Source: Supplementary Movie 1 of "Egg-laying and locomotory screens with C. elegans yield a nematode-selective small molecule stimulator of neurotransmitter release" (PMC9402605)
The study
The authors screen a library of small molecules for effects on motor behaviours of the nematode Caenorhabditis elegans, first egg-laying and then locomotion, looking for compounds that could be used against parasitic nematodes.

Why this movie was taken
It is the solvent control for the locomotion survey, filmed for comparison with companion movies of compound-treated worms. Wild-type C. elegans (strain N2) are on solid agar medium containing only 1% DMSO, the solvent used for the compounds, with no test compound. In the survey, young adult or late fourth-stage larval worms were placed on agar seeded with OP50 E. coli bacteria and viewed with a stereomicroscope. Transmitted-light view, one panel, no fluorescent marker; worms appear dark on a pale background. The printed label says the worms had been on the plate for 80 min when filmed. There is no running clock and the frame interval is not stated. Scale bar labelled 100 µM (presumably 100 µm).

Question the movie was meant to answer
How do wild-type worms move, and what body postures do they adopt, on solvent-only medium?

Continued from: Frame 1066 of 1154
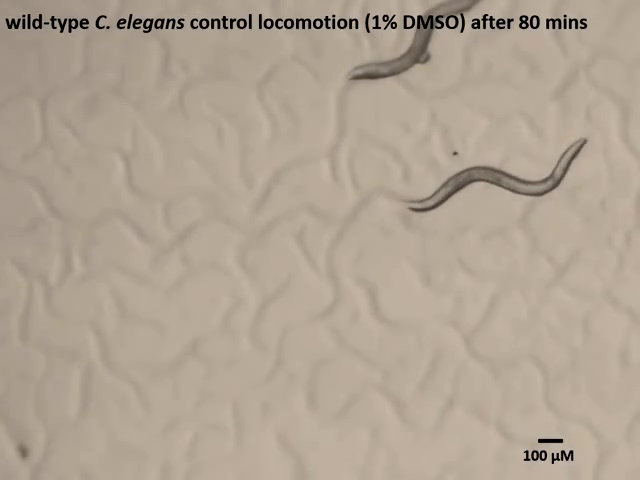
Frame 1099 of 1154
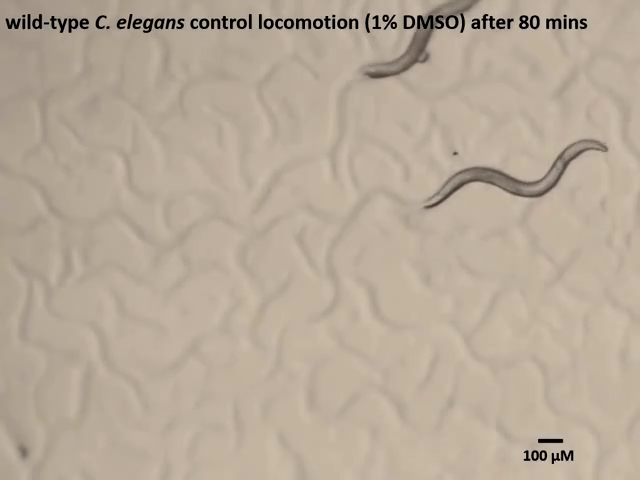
The left worm completes the half head swing it had just begun, adding a bend of opposite sign at the front of its forward wave. Its nose tip turns over quickly at first, then the neck arches more gradually into a small crest as the head extends, presumably as the opposing neck muscles take up the contraction. Its tail advances about 70 µm and its tip straightens out of its last curve, while the older crest and trough drift back only about 15–20 µm. Thus a bend forms at the head as another runs out at the tail, with modest slip.

The middle worm ends its near-pause. Its tail follows its curve about 60 µm in small steps while the visible bend holds its place beside the stationary particle. It restarts without visible reversal, again fitting a brief slow spell rather than lasting impairment by DMSO, although its hidden head leaves the trigger unknown.

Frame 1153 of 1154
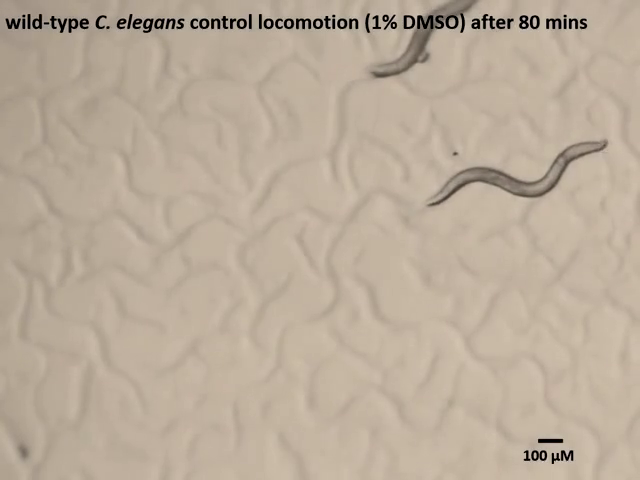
The left worm almost stops crawling while its nose keeps moving, once more showing that head muscles can work with little thrust from the body. Its downturned nose lifts early and the small neck crest flattens; the tip then tilts slightly up, turns down again and tilts up once more at the end, while the neck barely changes direction. This back-and-forth looks like small foraging flicks rather than a new half swing. Its tail creeps forward about 25–30 µm at most, and the older crest and trough hold their places.

In the last frames the nose pulls back about 10–15 µm and the tail about 15 µm. Nose bending could explain part of this, but it could also be the start of a small reversal; the movie ends too soon to tell. The middle worm's tail advances about 20–30 µm along its curve and then barely moves.

Overall, this control shows head-led, low-slip forward waves in smooth, extended bodies, interrupted by brief slow spells. Without DMSO-free worms, a subtle solvent effect cannot be excluded.

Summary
Each worm crawls by starting bends at the head. Its body-wall muscles presumably pass these bends backward through alternating contraction, guided by motor neurons and stretch feedback known from other work. Timing is given by frame because there is no clock.

All three worms are motionless to about frame 55, probably a held image, and are crawling forward by 130. The middle worm stalls against its neighbour around 130–190 and recovers by 280. Meanwhile the left worm nearly stops around 227–249 as its nose slides along the middle worm's tail. The middle worm stalls again from about 346, slipping back some 15 µm, until its neighbour slides off it around 487–515. The rightmost worm has almost left view by 583. The left worm repeatedly swings its head and adds new bends, moving its tail roughly 1.5 mm between 280 and 1153. Its older bends stay nearly fixed on the agar, so slip is small. Both remaining worms have brief slow spells at different times: the middle around 645–735 and 1006–1066, the left around 886–930 and 1099–1153.

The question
The movie answers this partly. Posture is clear: worms on solvent hold smooth, extended S-shapes with alternating bends, never coiled, shortened or rigid (frames 1, 583, 886 and 1153). They move forward by head-led, low-slip waves (130, 280–493 and 583–886), with small nose flicks and short slow spells (around 724, 946 and 1066).

No definite reversal or deep turn appears; two backward slips of about 15 µm (middle worm around 405–435, left worm at the end) are too small to call. This is not a limit set by the solvent: in a companion movie, probed wild-type worms on 1% DMSO back up and make deep turns. Each picture is held for several frames and the frame interval is missing, so true speed cannot be measured. The left worm's gain per new picture falls late, from about 15 to 11 µm, while the middle worm's does not. Three worms, without DMSO-free animals, cannot exclude a subtle solvent effect; in worms grown on DMSO, 0.5% barely changed thrashing but 1.5% cut it by 29% [PMC9494168].

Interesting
First, the head keeps moving while the tail barely advances, in the left worm (886–930 and 1099–1153) and in the middle worm (679–723). Head movements may run partly independently of body drive; in other work, several parts of the forward circuit can generate rhythms on their own [PMC5780042]. I am fairly sure of the dissociation, less of its cause. Calcium imaging of head and body motor neurons or muscle, with tracked posture, could test it.

Second, worms slow while touching another worm and resume on release: the middle worm (346–515) and, briefly, the left worm (227–249). A blocked head or touch-induced slowing could explain this. Water-film drag is less likely for the middle worm, because its neighbour slides the same way, faster, and should pull it forward. Confidence is low to moderate, because the middle worm later stops with no visible worm contact. Compare paired and isolated worms, including touch-insensitive *mec-4* mutants and nose-touch mutants.

Third, nose contacts with a neighbour's head (130), a tail (210–250) and the small particle (547–583) trigger no visible reversal. These contacts may be too gentle or glancing. The backing of probed worms on DMSO in the companion movie makes a general loss of the reversal response unlikely, though a reduced sensitivity to light touch remains possible. I am confident about the absence, but not the reason. Calibrated nose touch with calcium imaging of ASH and FLP, the main neurons for nose-touch reversal [PMC3145979], with and without DMSO, could test this.

